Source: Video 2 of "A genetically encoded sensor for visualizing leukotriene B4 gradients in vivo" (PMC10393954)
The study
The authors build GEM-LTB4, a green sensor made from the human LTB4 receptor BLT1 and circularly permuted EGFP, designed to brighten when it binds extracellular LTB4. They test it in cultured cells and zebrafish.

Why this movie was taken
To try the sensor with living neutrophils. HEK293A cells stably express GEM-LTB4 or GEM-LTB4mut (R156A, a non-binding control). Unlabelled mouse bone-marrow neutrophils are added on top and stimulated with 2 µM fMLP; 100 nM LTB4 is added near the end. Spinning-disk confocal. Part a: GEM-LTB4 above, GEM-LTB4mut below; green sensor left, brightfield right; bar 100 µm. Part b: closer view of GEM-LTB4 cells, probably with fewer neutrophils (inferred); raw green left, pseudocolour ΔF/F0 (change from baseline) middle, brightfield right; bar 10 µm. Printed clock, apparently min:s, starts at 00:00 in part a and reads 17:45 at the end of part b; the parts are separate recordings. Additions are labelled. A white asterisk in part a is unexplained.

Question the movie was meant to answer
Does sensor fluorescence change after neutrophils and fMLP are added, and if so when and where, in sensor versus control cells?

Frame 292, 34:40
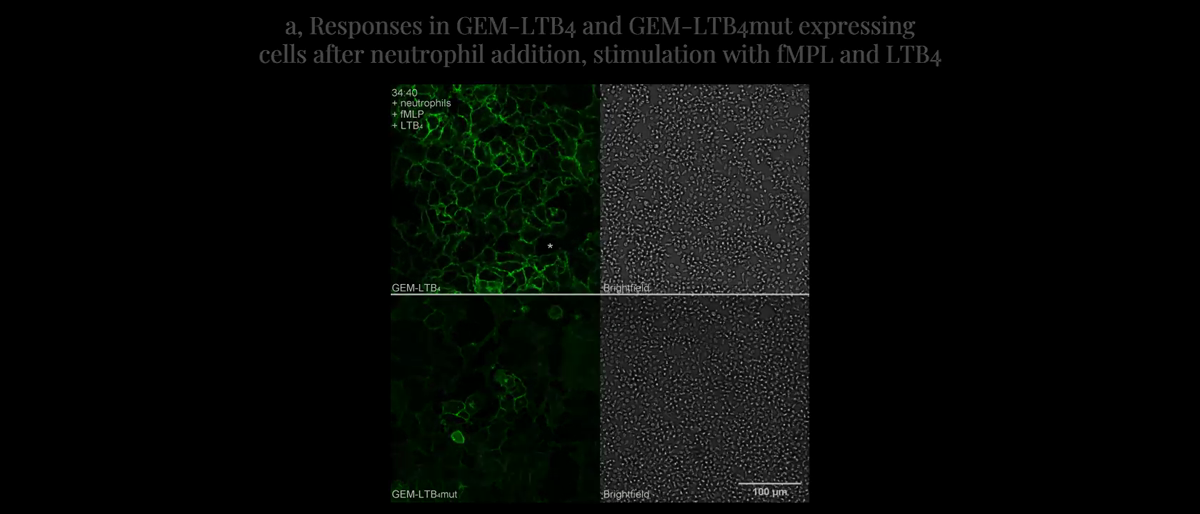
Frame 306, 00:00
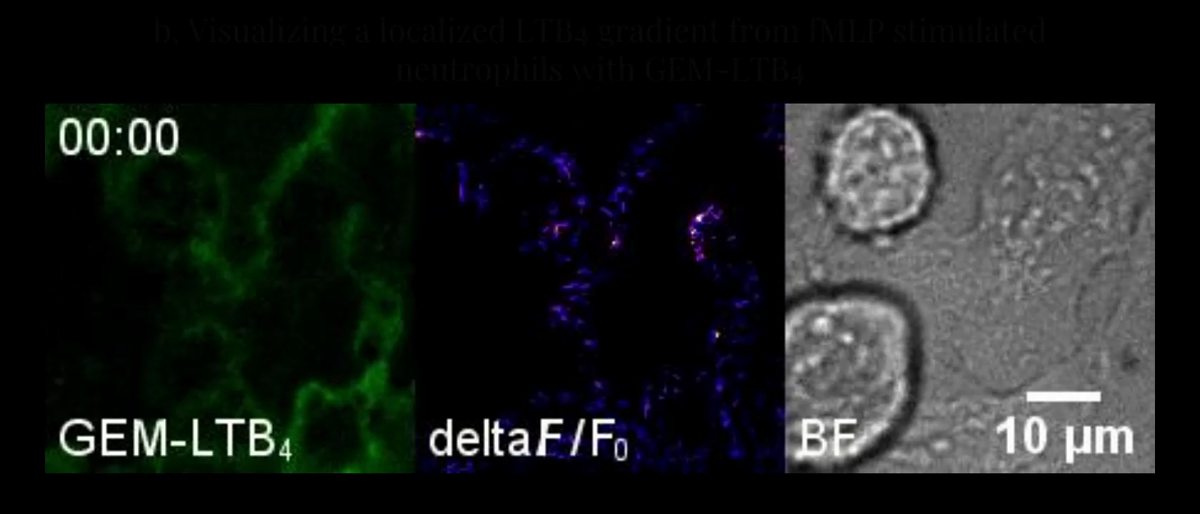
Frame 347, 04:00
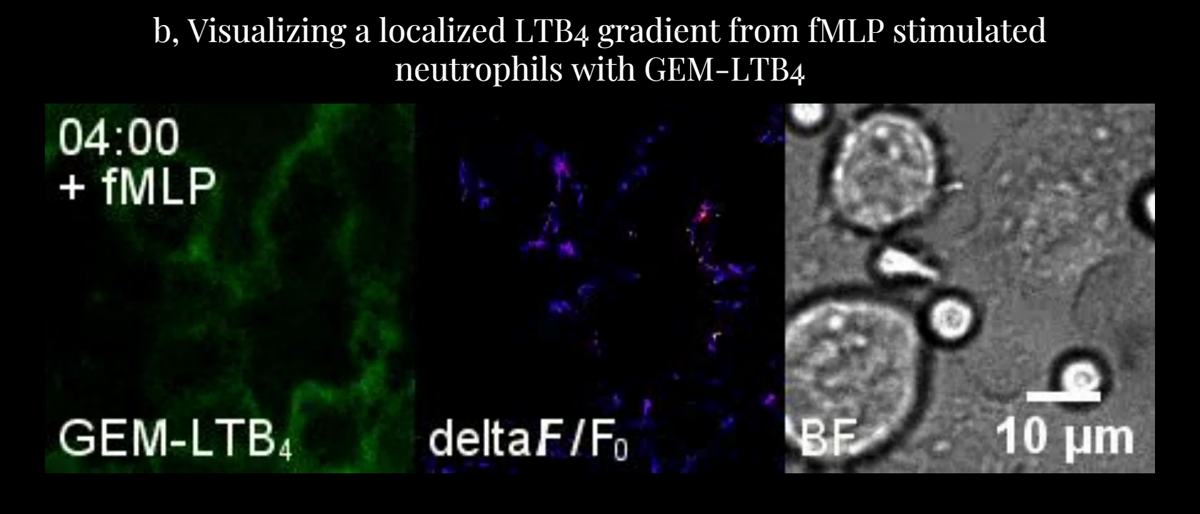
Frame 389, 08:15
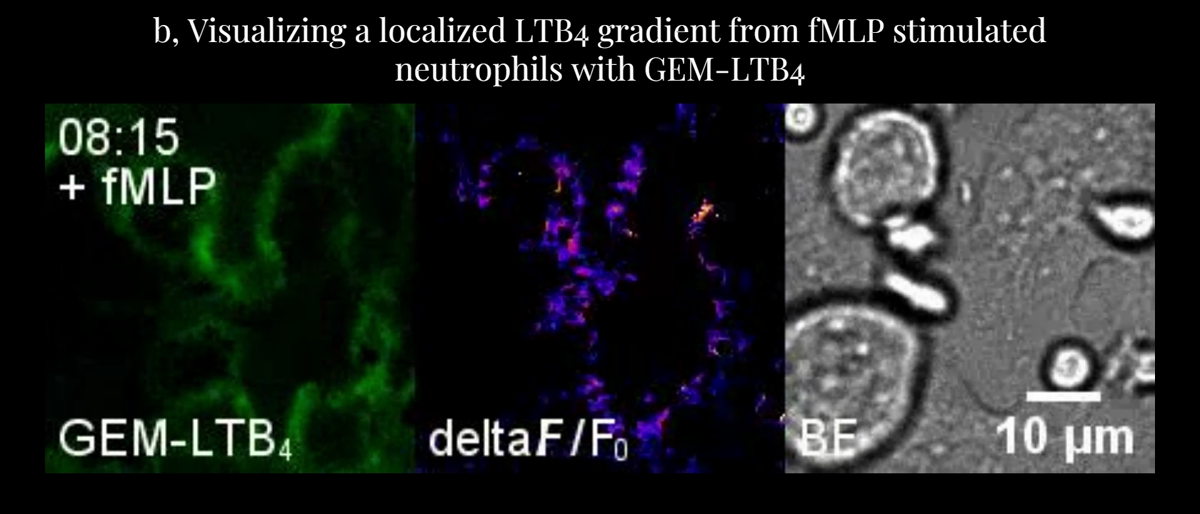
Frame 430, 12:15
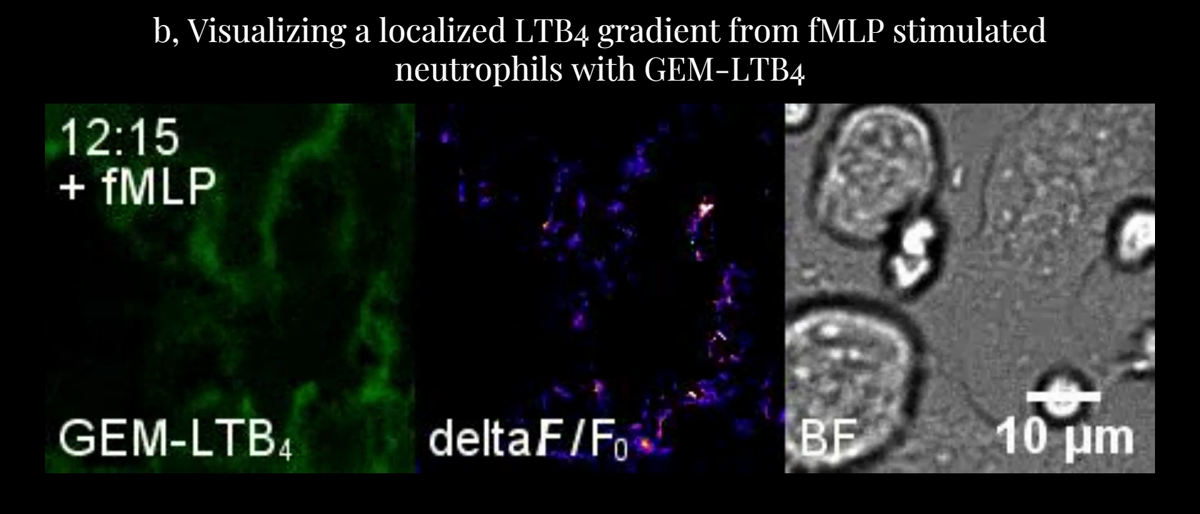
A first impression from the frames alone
Local LTB4 signal starts when the second neutrophil activates, not when the first one polarises. Frames: the first neutrophil is irregular by 02:00 and wedge-shaped at 04:00, yet nearby ΔF/F0 stays at its speckled baseline through 04:45. The signal appears at 05:00, in the frame where the second neutrophil first protrudes, and spreads outward at lower amplitude. Inference: polarisation alone does not mean detectable release. The second cell may be the source, the first may release after a lag and recruit the second, or detectable output may need two close cells reinforcing each other through BLT1. Established: LTB4 can act as a relay signal between fMLP-stimulated neutrophils. One pair cannot separate these options, and delayed fMLP activation of the second cell also fits.

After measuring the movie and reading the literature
Lipid signal appears minutes after first neutrophil changes shape
In one pair of neutrophils, the first cell changed shape for more than three minutes with no detectable LTB4 signal nearby; the signal then appeared within one 15-second frame of the second cell starting to move, but the movie cannot show which cell released it or whether either influenced the other.

The timing holds, in one event from one pair. The tests that would show the second neutrophil matters could not be run: isolated against paired cells, 5-lipoxygenase or BLT1 loss, a sparse mutant-sensor control. The one test available, locating the source, does not single out either cell.

Seen. The first neutrophil (N1) settles by about 1:30 and is irregular, though it rounds up briefly at 3:15 and 4:30. Membrane between the cells stays flat through 4:45, then brightens by 0.14 at 5:00 and 0.66 by 6:00, while membrane more than 18 um away is unchanged at first. In 17 of 18 combinations of place, radius and baseline the rise is first detected at 5:00; the other gives 5:15. The second neutrophil (N2), round since 2:45, has a small bump at 4:45 and is clearly irregular at 5:00. A weak rise beside N2 at 4:45 is borderline. The two events coincide to about one frame; order is unresolved.

Which cell? Brightness-weighted fits lie nearer N2. Ratio fits lie midway: in bootstraps the midpoint wins 62-89%, N2 6-38%, N1 0-4%. This counts against N1 alone, the cell the authors mark. But sensor is sparse beside N1, and simulated N1 sources are located less precisely. A midpoint could equally mean two independent sources.

Is a second cell needed? The delay is ordinary. In the dense field the sensor turns up roughly 5 min after addition and the mutant does not; the paper says about 5 min. Neutrophils preincubated with fMLP raise the signal at once, so the lag lies in the cells, not the sensor. Dense cells all have neighbours, however, so this does not show a lone cell would signal. Against a pair effect, the cells were neighbours from 2:45 in silence, and signal faded as they drew together, from 14.3 to 5.5 um. Against simple recruitment, N2 first shifts away from N1. A third neutrophil about 30 um away starts moving at 5:15 without detectable signal beside it; a fourth stays round while its local trace rises to 0.22. Shape and signal do not match cell by cell.

In print. Fig 2e,f shows this field, the onset, gradient and decay. It does not compare onset with either cell's shape. LTB4 relay and transcellular synthesis are published. What remains new is a timing detail from one pair; cause and mechanism are untested.

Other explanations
1) N2 is the first detectable releaser (about 20%). For: same frame, possible weak rise beside it at 4:45; weighted fit 3.5-5.6 um away. Against: ratio bootstrap prefers it in only 6-38%; sparse sensor near N1 biases the comparison.
2) Onset needs both cells, through BLT1 reinforcement or shared precursors (about 12%). For: midpoint is the best single source in 62-89%; transcellular LTB4 synthesis among neutrophils is published (PMC9576560). Against: a midpoint also results from two independent sources or from where the sensor lies; the cells were neighbours from 2:45 without signal, and signal faded as they drew together.
3) Optical or membrane-movement artefact (about 5%). For: no sparse mutant control; 1 event; N3's trace drifts widely. Against: graded over about 10 um, reversible, no drift; mutant shows no rise in the dense field.
4) N1 signals first and recruits N2 (within the best explanation). For: N2 later approaches. Against: its first area gain is directed away from N1 (123 degrees at 4:45, 171 at 5:00, 175 at 5:15; approach only from about 6:30).
Remainder about 3%: another cell or source outside the view.

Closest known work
Nearest: PMC10393954 (source; opened by passages and figures). Same event, latency and gradient; it attributes the signal to one neutrophil. Left as new: in 1 pair, onset lags N1's first irregular shape by over 3 min and falls within one frame of N2's shape change, with the source unresolved.
PMC9576560 (opened by keyword): transcellular LTB4 synthesis between neutrophils; fungal swarms, no onset timing in a pair in the passages read.
PMC8262914 (opened by keyword): fMLP-stimulated exosomal LTB4 release and relay; no extracellular LTB4 imaging around pairs in the passages read.
PMC7372224 (opened by keyword): cooperative calcium and LTB4 in zebrafish wound clusters.
PMC7781602 (opened by keyword): LTB4 relay model at collective scale.
PMC12922757 (opened by keyword): cPLA2alpha, exosomal LTB4, calcium spikes after nuclear squeezing.
PMC8298094 (opened by keyword): pioneer neutrophils seed swarms.

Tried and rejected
A slow pre-signal change under N1 from 1:00 to 3:30 (-0.3 to about 0) was within the range of other patches (about 7th percentile), so it was not taken as early release; it does limit how flat N1's baseline is (SD 0.06-0.09 with the long baseline at 3-5 um). Source distances in a check swapped x and y and were replaced by checks. N2 tracking failed once from a swapped seed, redone in a check. BF drift estimates were unreliable. Reading the part a label by pixel count failed (0 bright pixels), so I used the visible label at 2:20. Diffusion cannot rank sources at 15 s (inference from D about 1e-10 m2/s). Absolute dF/F0 depends on display scaling and clipped black level.

